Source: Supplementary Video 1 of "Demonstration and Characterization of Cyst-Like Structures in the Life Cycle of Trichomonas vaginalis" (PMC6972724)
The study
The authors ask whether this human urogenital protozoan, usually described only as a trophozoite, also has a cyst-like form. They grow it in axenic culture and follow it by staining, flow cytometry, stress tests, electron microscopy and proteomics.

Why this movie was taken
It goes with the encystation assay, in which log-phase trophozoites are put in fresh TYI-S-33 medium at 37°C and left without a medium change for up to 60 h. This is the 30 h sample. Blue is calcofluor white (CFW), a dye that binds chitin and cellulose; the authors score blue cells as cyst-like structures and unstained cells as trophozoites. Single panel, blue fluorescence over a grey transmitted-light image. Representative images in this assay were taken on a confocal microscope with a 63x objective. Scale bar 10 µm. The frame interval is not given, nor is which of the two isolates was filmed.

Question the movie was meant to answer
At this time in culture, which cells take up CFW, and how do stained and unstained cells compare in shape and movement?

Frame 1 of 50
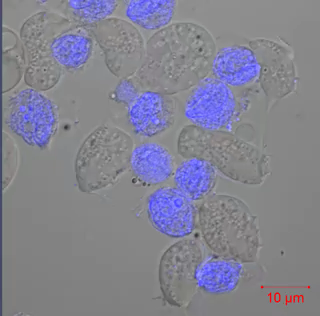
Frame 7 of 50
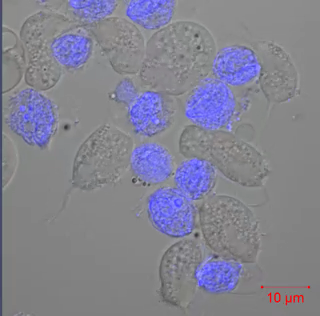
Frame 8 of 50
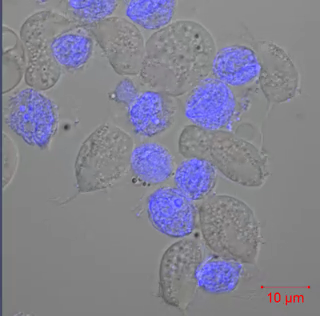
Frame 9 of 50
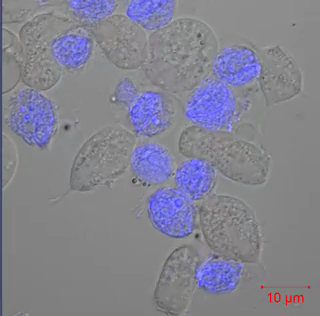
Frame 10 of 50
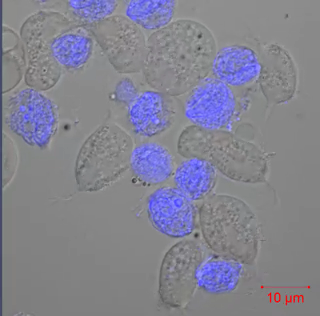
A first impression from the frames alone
A deforming, otherwise unstained trophozoite appears to carry discrete CFW-positive spots. Small weakly labelled spots lie within the outline of this cell in many frames (for example 1, 8, 20 and 44), while the cell tilts and changes shape. The assay scores cells as stained or unstained, so a deforming cell with punctate label would be an intermediate class. The spots could be early polysaccharide-filled vesicles, engulfed debris from stained cells, dye taken up by endocytosis, or specks lying above or below the cell. T. vaginalis is known to be phagocytic, so uptake is a serious alternative to early encystation. The frames cannot show whether the spots are internal.

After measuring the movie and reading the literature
Blue-dyed specks carried by an unstained Trichomonas cell
One of eight moving Trichomonas cells that would be counted as unstained carries one or two tiny blue-dyed specks; because similar specks float loose and sit on other cells, swallowed or stuck debris is likelier than the start of a cyst, though the movie cannot show which.

What would decide the cause is missing: there is no depth series, membrane marker, wash or unstained control. The observation itself is sound.

One of eight unstained trophozoites measured in this field carries calcofluor-positive specks: one in all 50 frames, a second in sixteen. With the rims of stained cells masked, it is positive in 48 of 48 usable frames; six other cells never are and one is once. The specks are faint and lie in the granular middle of the body, not its lower part.

They are not on the glass. The stage is still to 0.05 pixel and stuck specks stay put, whereas the main speck wanders almost 2 µm. Lengthwise it moves with this cell (r 0.62-0.78 by whole-pixel matching at three places in it) and not with three others (-0.05 to 0.20). Sideways the link is weak and depends on the matching method (0.51 or 0.13), and the speck slips relative to granules. A vesicle in moving cytoplasm or a particle on the membrane would both do this. Frames 9 and 30 are out of order.

Debris or dye, swallowed or stuck, is the best account (about 72%). Loose specks pass through the medium, though rarely in this movie (six detections in two open areas). In the excystation movie they are commoner, three of five sampled cells have specks over or at them, and specks ride by eye on a further motile cell. Two of those three cells show only stationary specks, and the motile-cell tracks are short. That culture runs in the opposite direction, so speckling is not specific to encystation. T. vaginalis is an established phagocyte, but I saw no capture.

Early cyst-wall vesicles remain possible (about 12%). Entamoeba makes chitin in vesicles and shows calcofluor spots before the wall is complete. Here one speck is lost and the other dims (14.4 to 10.3), though bleaching, focus and the unknown interval weaken that point.

Timing cannot help. Supplementary Fig. 1b prints this field as 30 h, and Supplementary Fig. 2a prints what looks like the same field as 48 h. The text does not mention speckled trophozoites. Fig. 6 shows a faint blue blob at about the place of an arrowed trophozoite, without comment. A later paper notes an older report of chitin markers on apparent trophozoites.

What remains new is small: one motile, otherwise unstained cell with specks, which is a caution for scoring rather than evidence of a transitional stage.

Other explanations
1) Early encystation vesicles or wall patches: about 12%. For: Entamoeba makes chitin in vesicles before the wall (PMC2698119) and starts with CFW spots (PMC10818507); the culture contains newly stained cells. Against: 1 of 8 cells; B is lost and A dims from 14.4 to 10.3; speckled cells also occur in the excystation culture. Caveats: unknown frame interval makes lack of growth weak, bleaching or focus could dim A, and the 30 h label is uncertain (see source paper).
2) Speck above or below, independent of the cell: about 6%. Against: lengthwise motion shared with this cell only; for: weak sideways link.
3) Autofluorescent granule, or trophozoite chitin as cited from Kneipp et al.: about 6%. No unstained control.
4) Remnant of a cyst wall on a reverted cell: about 3% here; more plausible in Video 2.
5) Compression or bleed-through: about 1%. Discrete, moving, and absent from the other trophozoites.

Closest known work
Nearest: PMC10818507 (passages opened): CFW spots and partial walls in encysting Entamoeba invadens. Same: spots before full stain. Differs: other organism, on the surface, progression shown.
PMC2698119 (passages opened): chitin in secretory vesicles before the wall in E. invadens, checked by serial sections. Differs: organism, location proven.
PMC13750659 (passages opened): T. vaginalis pseudocysts; notes that CFW stained only CLS in the source study while Kneipp et al. 1998 (not opened) reported chitin markers, CFW included, on apparent trophozoites. Same: label on trophozoites. Differs: no moving specks in the passages.
PMC13332039 (passages opened): CFW-positive cysts in Tritrichomonas foetus; calls CFW nonspecific for beta-linked polysaccharides. No CFW specks in trophozoites in the passages.
PMC8616307 and PMC10747464 (passages opened): T. vaginalis phago- and trogocytosis, debris uptake, citing others. No CFW.
Left as new: only that one motile, otherwise CFW-negative T. vaginalis cell carries discrete CFW specks; no new mechanism.

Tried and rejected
Fixed on glass: rejected. Noise or compression: rejected by persistence and absence in seven other cells. Rigid attachment to granules: not supported. Sideways co-motion: not robust, 0.51 falls to 0.13 with coarser matching. T3 positive in a check: stained-cell rim, cleared in a check. Video 2 counts of 49, 50 and 40 frames were inflated by rims; corrected to 49, 37 and 26. Sudden pose changes at frames 9 and 30: frame order, not behaviour. Lower-part location: corrected. Capture of a loose speck by this cell: not seen. A fixed reference at (102,53) jumped between peaks and was dropped; a check stopped with an error and was redone in a check. Searches on CFW uptake and phagocytosis of stained debris found no match.

